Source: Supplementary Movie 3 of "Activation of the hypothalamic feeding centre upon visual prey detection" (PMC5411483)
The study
The authors image neuronal activity in zebrafish larvae that have never been fed, free-swimming or held in agarose, to ask which brain areas respond to prey and how these areas are connected.

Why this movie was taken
It is part of a search through Gal4 lines that express the calcium sensor GCaMP6s (brighter when calcium rises) in different brain regions. The larva is 4 days post-fertilization, unfed, and carries UAS:GCaMP6s driven by the line gSAzGFFM119B. This line labels cells in the pretectal area, and also the dorsal half of the forebrain, olfactory bulb, preglomerular nuclei, optic tectum and cerebellum; none is labelled in the frames. Single greyscale panel, epifluorescence, larva in a small chamber with a few paramecia (prey). Recordings were made at 100 frames per second; the printed clock runs from 0.00 to 2.04 s over 63 frames (about 33 ms apart). No scale bar. The larva is free to move, so movement can alter apparent brightness.

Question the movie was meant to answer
Does GCaMP6s fluorescence change in any labelled brain area when a paramecium is present, where and when, and how does any change relate to the paramecium's position and the larva's behaviour?

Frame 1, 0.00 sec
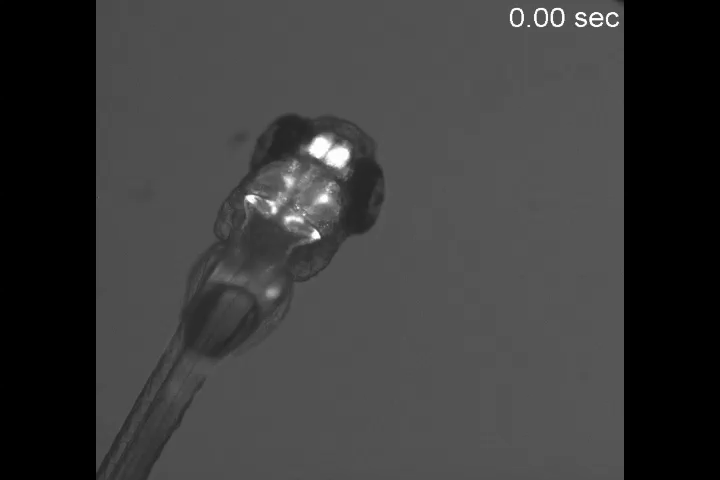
This unfed larva is set up to detect prey by sight, and the question is which labelled neurons respond when it does. In zebrafish, retinal ganglion cells cross to the opposite side of the brain and end in the optic tectum, which maps visual space, and in pretectal areas. These feed premotor circuits for eye convergence, turning and approach swims. GCaMP6s brightens as spiking raises calcium, but it rises over about a hundred milliseconds or more and decays over a second or longer, so it blurs fast events.

Seen from above, the dorsal forebrain forms two intense lobes between the pigmented eyes. Behind it lie the paired tectal lobes, then bright bands that are probably cerebellum. The pretectum sits just in front of the tectum (PMC6783268), so the faint, grainy cluster on each side, just behind the forebrain, is the likely pretectal labelling. The compact bright spot behind each cluster probably belongs to another structure, perhaps the deeper preglomerular nuclei, since light from all depths overlaps here.

The larva holds its trunk straight, with no bend to suggest swimming. A small dark body just outside the left eye is too blurred to identify: it could be out-of-focus prey or debris. Prey on that side would favour a right-sided response through the crossed pathways. The right bright spot already looks somewhat brighter than the left, but uneven expression or head tilt could explain that. Brightness in one frame is not activity; only change over time will show it.

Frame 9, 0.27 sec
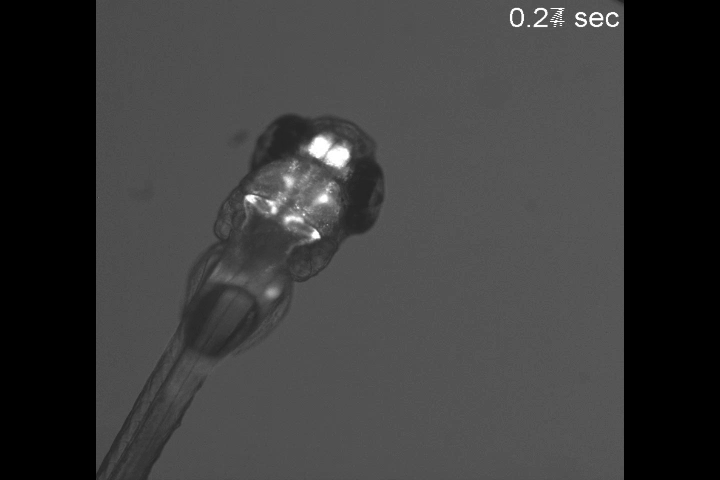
The larva stays at rest and none of its labelled neurons shows a clear calcium rise over this quarter second. The trunk remains straight, the head and eyes keep their positions, and the tectum, the pretectal clusters, the bright spots behind them and the cerebellar bands hold their brightness. With no movement to disturb the signal, this is a useful baseline. GCaMP6s would have had time to report a strong burst, though a weak or late one could be missed, and the forebrain lobes look saturated, so a rise there could be hidden.

The right bright spot stays brighter than the left by about the same amount, which fits uneven expression or tilt better than a new response. A slow decay from earlier activity would barely show in this time.

The dark body beside the left eye has hardly moved. Swimming paramecia usually cover a visible distance in this time, so it may be a resting one or debris. In other work, small moving objects drive prey-sensitive neurons best, so a stationary body is probably a weak stimulus.

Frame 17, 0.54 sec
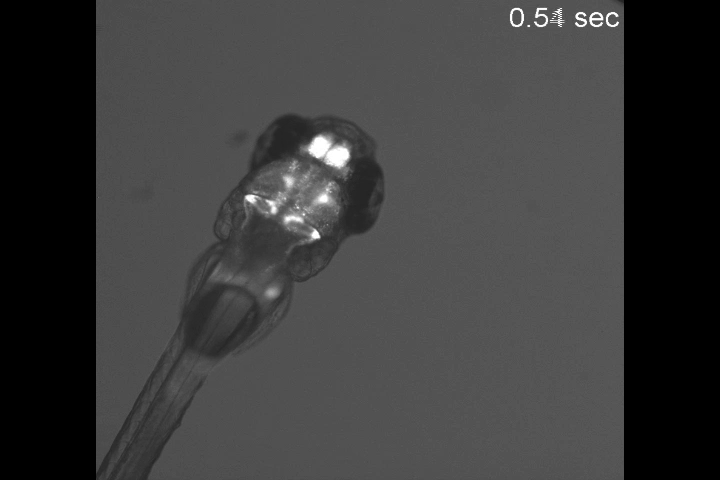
The larva stays at rest, and its labelled neurons again show no clear calcium rise, so the quiet baseline now covers about half a second. The trunk is straight and the eyes have not rotated inward. In other work, eye convergence marks the start of a hunt in larval zebrafish, so nothing here suggests that this larva has begun one.

Both pretectal clusters hold their brightness to within about one percent. The right bright spot behind them remains brighter than the left without visibly rising or fading. That adds some support for uneven expression or tilt, since a large earlier transient should have begun to decay by now, although steady firing could also hold the signal level.

The dark body beside the left eye is still almost stationary. If it is a paramecium, its image is probably not sweeping across the retina enough to drive a strong response. Weak activity in a few cells could still be lost in the overlapping out-of-focus light.

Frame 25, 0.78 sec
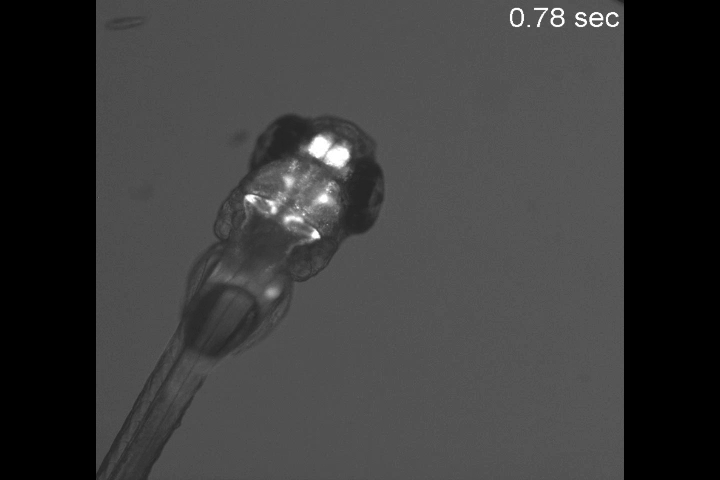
A paramecium has swum into the larva's left visual field, and the right pretectum appears to be starting to respond. Fluorescence in the small right pretectal cluster began to climb at about 0.66 s, roughly 0.1 s after the prey's tip entered the recorded area, and is now some 9 percent above its steady baseline. A diffuse area behind the right bright spot has risen by a similar amount. In companion recordings from this study the inferior hypothalamic lobe lies at this place, so pretectal axons ending there may contribute. The left cluster, tectal lobes and cerebellar bands hold near baseline, and the head has not turned, so tilt or flicker is an unlikely cause. The larva may also have seen the prey before it reached the recorded area.

The slender, slipper-shaped cell advances along its long axis, obliquely toward the larva, at nearly half a body length every 0.1 s. Its shape and steady swimming identify it as prey, and make the motionless dark body beside the left eye look more like debris. It lies almost directly to the side of the left eye, spanning very roughly ten degrees. Left retinal output crosses chiefly to the right tectum and pretectum, which fits the side of the response. The larva keeps its trunk straight and its eyes unconverged, so no hunt has visibly begun.

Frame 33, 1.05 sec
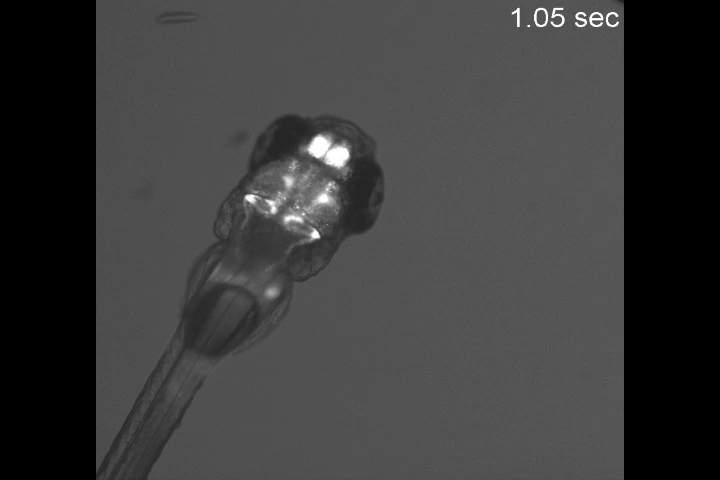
The right pretectum now responds clearly to prey sweeping forward through the left visual field, although the larva has not moved. The right pretectal cluster has brightened steadily to about 26 percent above baseline, three times its rise at the last look. The area behind the right bright spot, where pretectal axons may end in the inferior hypothalamic lobe, is up by nearly a fifth. The left cluster has risen by only about 3 percent, and the tectal lobes and cerebellar bands show little change, so the response is strongly one-sided and opposite the seeing eye. A continuous build-up over 0.4 s with a nearly motionless head is what GCaMP6s should show if these cells fire repeatedly while the prey moves.

The paramecium has covered a little over one body length in 0.27 s and has turned slightly, so it now passes ahead of the left eye rather than heading at it. Its bearing has shifted about ten degrees toward the front and it has come closer, so its image should be larger and should drive a more frontal part of the left retina. The trunk stays straight and the eyes unconverged, so pretectal activity precedes any visible hunting.

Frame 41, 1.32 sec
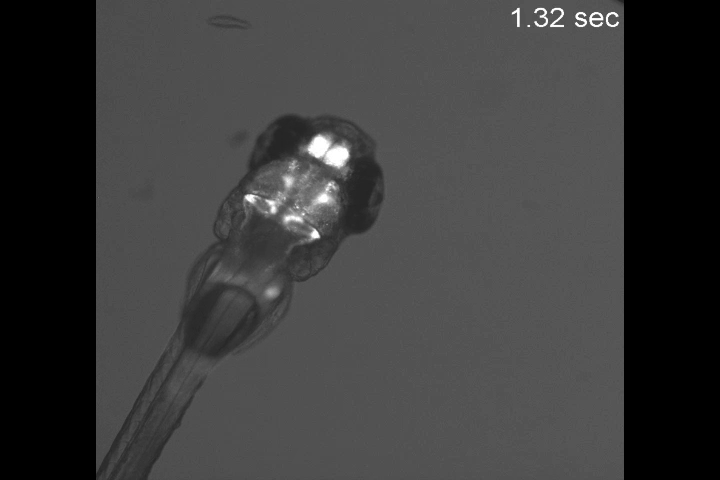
The right pretectal response keeps building, and the left pretectum may now be joining it. The right cluster has reached about 44 percent above baseline, and the area behind the right bright spot about 23 percent. Most of the bright spot between them holds steady, although its centre is close to saturation. The left pretectal cluster, flat until about 1 s, has climbed to roughly 10 percent. That rise is small and could include a slight roll of the head, but the left bright spot beside it, the midline and the cerebellar bands do not rise with it.

Meanwhile the paramecium swims steadily for another body length or so and angles slightly inward. It comes closer and moves a little over ten degrees further forward, but remains about 65 degrees left of the midline. Its image is therefore probably growing and reaching new cells of the left retina. At that bearing it is probably outside the right eye's view, so a real left pretectal rise would need input from across the brain or from circuits preparing a hunt. The trunk stays straight and the eyes show no clear convergence, so this activity precedes visible hunting.

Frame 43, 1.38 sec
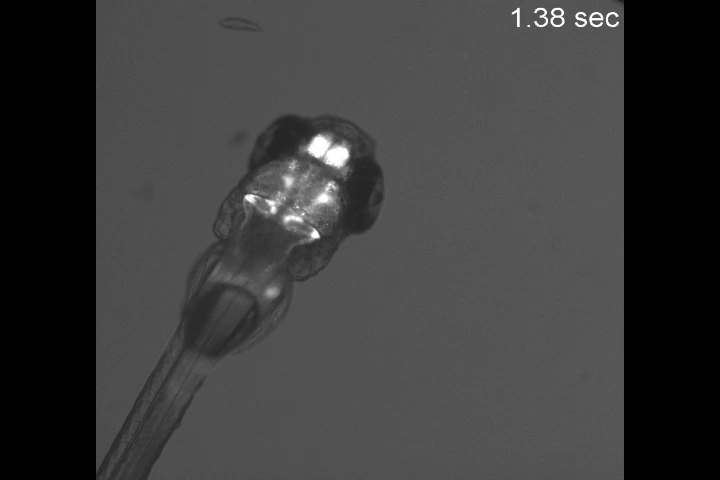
Pretectal activity climbs faster over these 66 ms while the larva is still at rest. The right pretectal cluster goes from about 44 to 52 percent above baseline and the left from about 10 to 15 percent, each among its quickest gains so far, while the cerebellar bands, tectal lobes and left bright spot stay nearly level. Such a late acceleration on both sides fits growing visual drive, recruitment of cells that prepare a hunt, or both. In other work, some pretectal neurons become active with eye convergence rather than with the sight of prey (PMC6783268), but the sensor here cannot separate the two groups.

The paramecium keeps swimming, covering about a quarter of its body length and shifting roughly four degrees further toward the front of the left visual field, still about 60 degrees from the midline. Its image therefore probably keeps moving across the left retina, supplying crossed input to the right tectum and pretectum. The larva's trunk stays straight and its eyes do not visibly converge, so the prey has not yet triggered overt hunting.

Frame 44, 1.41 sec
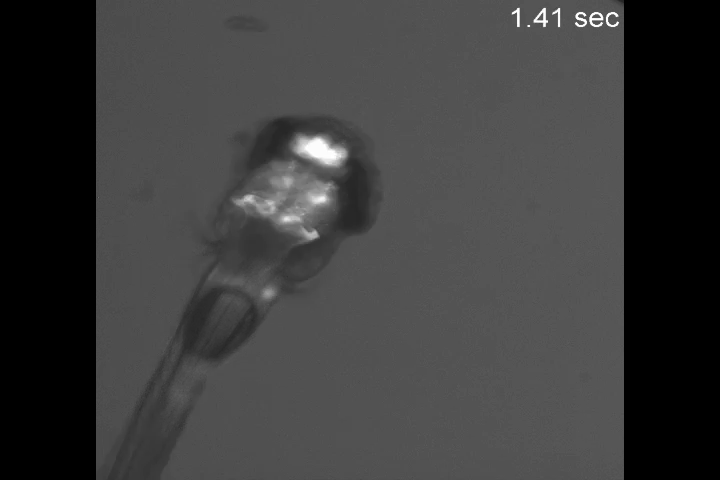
The larva has left rest and begun to move, about 0.8 s after the prey came into view. Within 33 ms the whole head blurs and the forebrain shifts slightly toward the paramecium's side. The tail swings the opposite way and the swim bladder stays nearly in place. This fits the start of a leftward turn toward prey well left of the midline, although an unrelated spontaneous swim could begin in the same way. The pectoral fins, folded along the trunk until now, appear to be swinging outward. Hindbrain and spinal motor circuits are probably driving this, but the movie does not show their activity.

The eyes look narrower and may be rotating inward, but blur and possible head roll prevent calling this convergence. The forebrain lobes merge and the tectal and pretectal labelling smears because the head is moving, so brightness changes in this frame cannot be read as calcium. The pretectal rise came before the movement, stronger on the right, so it cannot be a product of the turn; that order is compatible with pretectal activity helping to trigger it, but does not prove it.

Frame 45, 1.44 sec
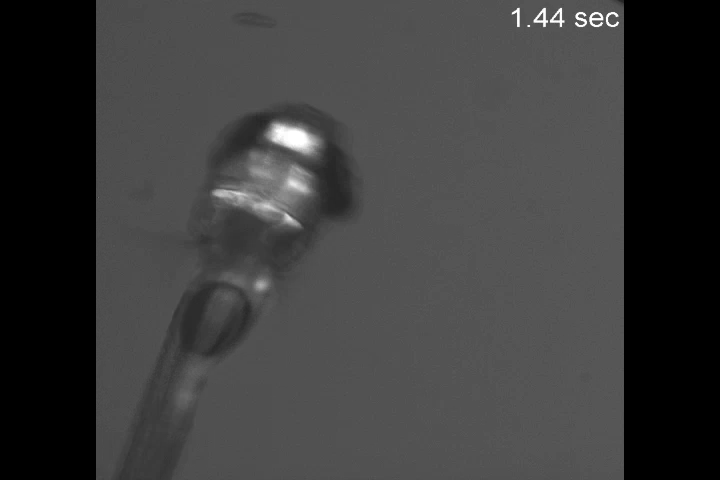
The larva continues its turn toward the prey. In 33 ms its head swings left by roughly a quarter of its width and the trunk behind it moves right, while the swim bladder stays near the pivot. The body axis rotates only about five degrees. With the head's sideways shift and the paramecium's own swimming, this brings the prey noticeably nearer the front, to about 40 degrees left of the midline. A turn that reduces prey angle strengthens the case for prey-directed orienting over an unrelated swim.

The front edges of both eyes now appear tilted toward the midline, which makes convergence more likely. In other work this marks the start of a hunt and gives binocular overlap ahead, but the blurred eyes cannot be measured reliably here.

The pretectal labels are smeared sideways and the cerebellar bands merge into a strip. Whether the pretectal rise seen before the turn continues through it cannot be judged until the head settles.

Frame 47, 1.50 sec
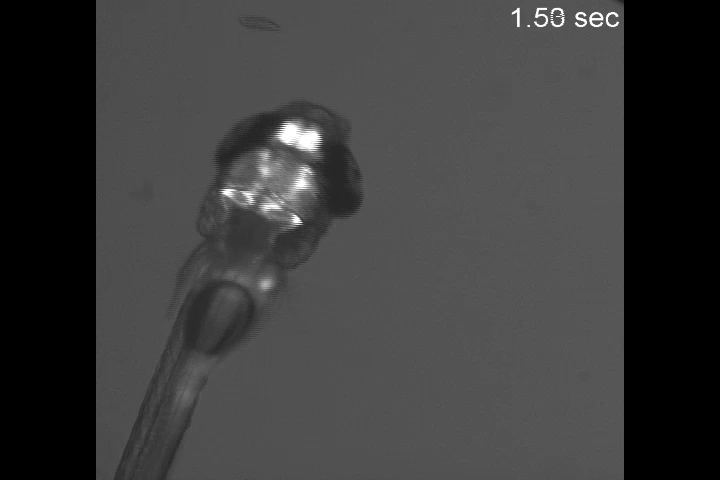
The larva's first turning movement is dying down, and it now looks committed to a hunt. Over about 60 ms the head slows and drifts slightly back to the right, while the trunk swings back into line with it and the left pectoral fin, which had been held outward, folds against the body. The larva gains little forward distance, so this is mainly a small reorientation. The prey still lies about 40 degrees left of the midline, leaving most of the correction for later.

With less blur, both eyes can be seen turned inward at the front, by about 15 degrees on the left and 12 on the right compared with rest. This firmly supports convergence and prey-directed behaviour over a spontaneous swim. Premotor drive to the medial rectus muscles probably holds them there.

The right pretectal cluster stands well above its level before the turn, and the left one also looks brighter. Smearing should dim small spots, as it does the left bright spot, so these gains are probably calcium, but residual motion and a changed head angle leave their size uncertain.

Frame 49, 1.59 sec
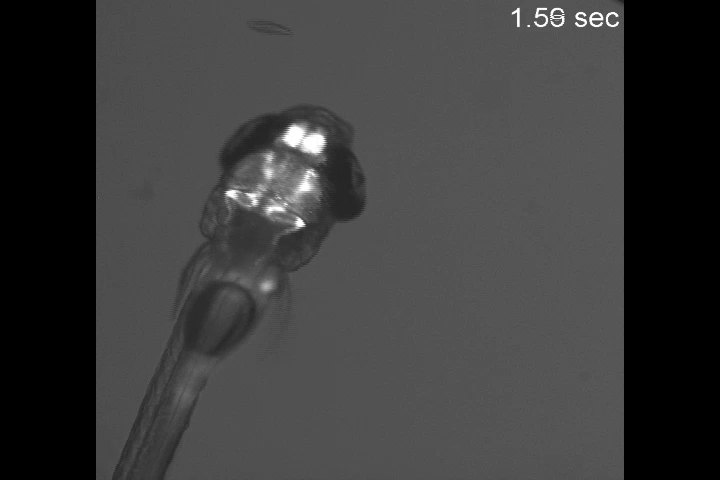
The larva is coasting to rest between hunting movements, keeping its eyes turned inward while its first turn fades. Over about 90 ms the head drifts only slightly rightward and backward, and the trunk stays nearly straight, with no new tail bend. This looks more like passive recoil than another swim. The right pectoral fin is faintly visible held away from the body and may help steady or brake it.

The paramecium swims on by roughly a quarter of its body length, but still lies nearly 40 degrees left of the midline. Sustained convergence after the body slows suggests the hunt continues, with more turning still needed.

As the head settles, both pretectal clusters prove much brighter than before the turn: the right is about 80 percent above baseline and joins the bright spot behind it, and the left is nearly 50 percent above. The area behind the right spot, perhaps the inferior hypothalamic lobe, is up by about half. The cerebellar bands have gained far less, roughly 5 to 13 percent, which is about what a new head angle might cause. The pretectal gains continue the rise that began at rest, so most of them are probably calcium, now on both sides.

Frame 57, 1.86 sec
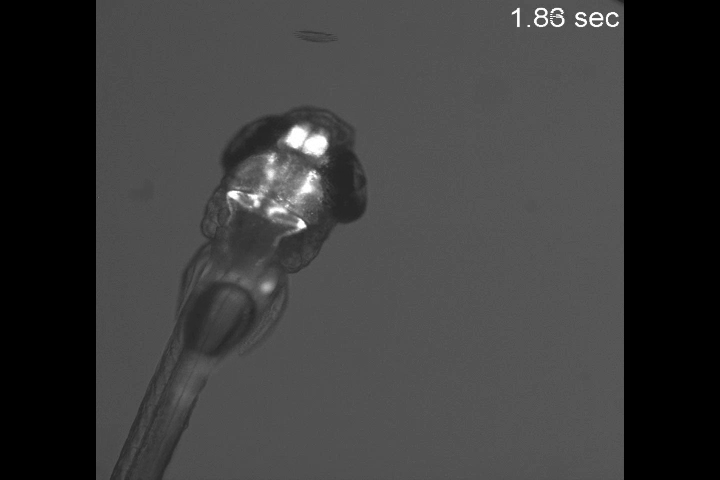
The larva now waits between movements with its eyes still turned inward, while the prey's own swimming does most of the work of bringing it forward. The paramecium covers about one body length in 0.27 s and goes from nearly 40 to about 20 degrees left of the midline. The larva's head barely drifts, its trunk stays straight, and its right pectoral fin folds back against the body within the first 0.1 s, ending the braking or recoil phase. Holding convergence through this pause suggests that the hunt continues, probably sustained by tonic drive to the eye muscles.

With the head settled, pretectal fluorescence still builds slowly on both sides: the right cluster has about doubled from its resting level and the left has gained about two thirds. Some of the early gain comes from sharpening as the head settles, but the slow rise continues after it. The cells are therefore probably still firing, since a finished burst should by now be levelling off or decaying. The left pretectum's share is not explained by prey seen only by the left eye; activity linked to convergence, or crossing connections, could recruit it. The cerebellar bands stay nearly level, so focus or illumination is an unlikely cause, although head roll may still add to the step at the turn.

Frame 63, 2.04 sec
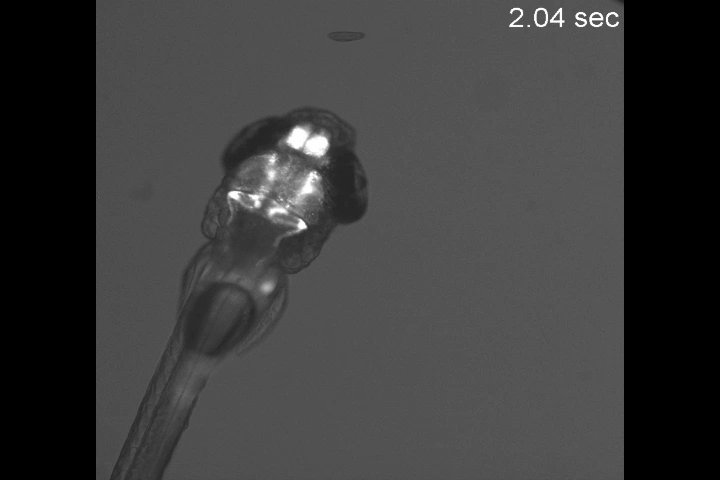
The larva keeps waiting with its eyes turned inward, and the prey's own swimming brings it almost straight ahead. The paramecium covers a little under one body length in 0.18 s and goes from about 20 to about 5 degrees left of the midline, while the larva's head drifts only slightly and its trunk stays straight. The prey swims across the larva's path without clearly coming closer. It is now probably within the view of both converged eyes, where in other work binocular overlap helps guide approach and capture, but the recording ends before any second swim or strike.

Both pretectal clusters stay high and still creep upward, the right to a little over twice its resting level and the left to about three quarters above its own. Frontal prey seen by both eyes could now drive both sides directly, although the left began to rise while the prey was still far to the left. Overall, the pretectum answers prey first and most strongly on the side opposite the seeing eye, before any movement, and is active on both sides during the hunt. Head roll may inflate the levels after the turn but not the earlier rise. This pathway therefore works before any feeding experience.

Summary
Prey detection in a zebrafish larva starts in the retina, whose output crosses to the opposite tectum and pretectum and can then drive eye convergence and turning. This unfed larva rested with steady GCaMP6s signals until a paramecium entered its left visual field at about 0.6 s. Within about 0.1 s the right pretectal cluster, just behind the forebrain, began to brighten. It climbed to about 9 percent above baseline at 0.78 s, 26 percent at 1.05 s and 52 percent at 1.38 s, while the head was still. A diffuse area behind it on the right, perhaps pretectal axons in the inferior hypothalamic lobe, rose by about half as much. The left pretectal cluster followed weakly after about 1 s, reaching 15 percent. At 1.41 s, about 0.8 s after the prey appeared, the larva began a small leftward turn, and by 1.50 s its eyes had turned inward by about 12 to 15 degrees each, as expected of a hunt. After the turn (1.59-2.04 s) both pretectal clusters kept rising, to about double on the right and three quarters above baseline on the left. The larva held convergence and waited while the paramecium swam from about 40 to 5 degrees left of its midline. The recording ended without a second swim or strike.

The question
Yes: the pretectal area responds. It brightens first and most on the right, opposite the prey, starting at about 0.66 s with the prey almost directly to the left. The rise leads the turn and convergence by about 0.75 s, so it is not a product of movement, and the tectal lobes and cerebellar bands change little in that time. The left pretectum joins later, weakly before the turn and clearly after it. The levels after the turn are less certain, because head roll or focus may add to them: the cerebellar bands stepped up by roughly 5 to 15 percent at the turn and then stayed nearly level. Blur at 1.41-1.50 s limits reading during the turn, and the forebrain is too saturated to judge. One trial cannot show that the activity causes hunting.

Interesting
First, the dark body beside the left eye, probably debris, lay there before the turn without evoking behaviour or a visible rise, whereas the moving paramecium was followed by both. The pathway may require motion. Confidence is low, because the body is out of focus and may not be seen well. Showing the same dot still and moving to a restrained larva would test this.

Second, the larva stayed converged for over 0.5 s without swimming, while the prey came forward unaided. It may wait when prey motion is favourable, or simply be between swims. The pause is clear; its purpose is a guess. Virtual prey moving inward, outward or not at all would test whether pause length changes.

Third, the left pretectum began to rise while the prey was still 60 to 75 degrees to the left, probably outside the right eye's view. In other work, some pretectal neurons respond to prey and others fire with eye convergence (PMC6783268), so the early right rise may be mainly visual and the later two-sided rise partly a hunting signal. Confidence is moderate for the left rise and low for this split. Comparing trials with and without convergence, using two-photon imaging and a calcium-insensitive reference, would separate the two and exclude head roll.

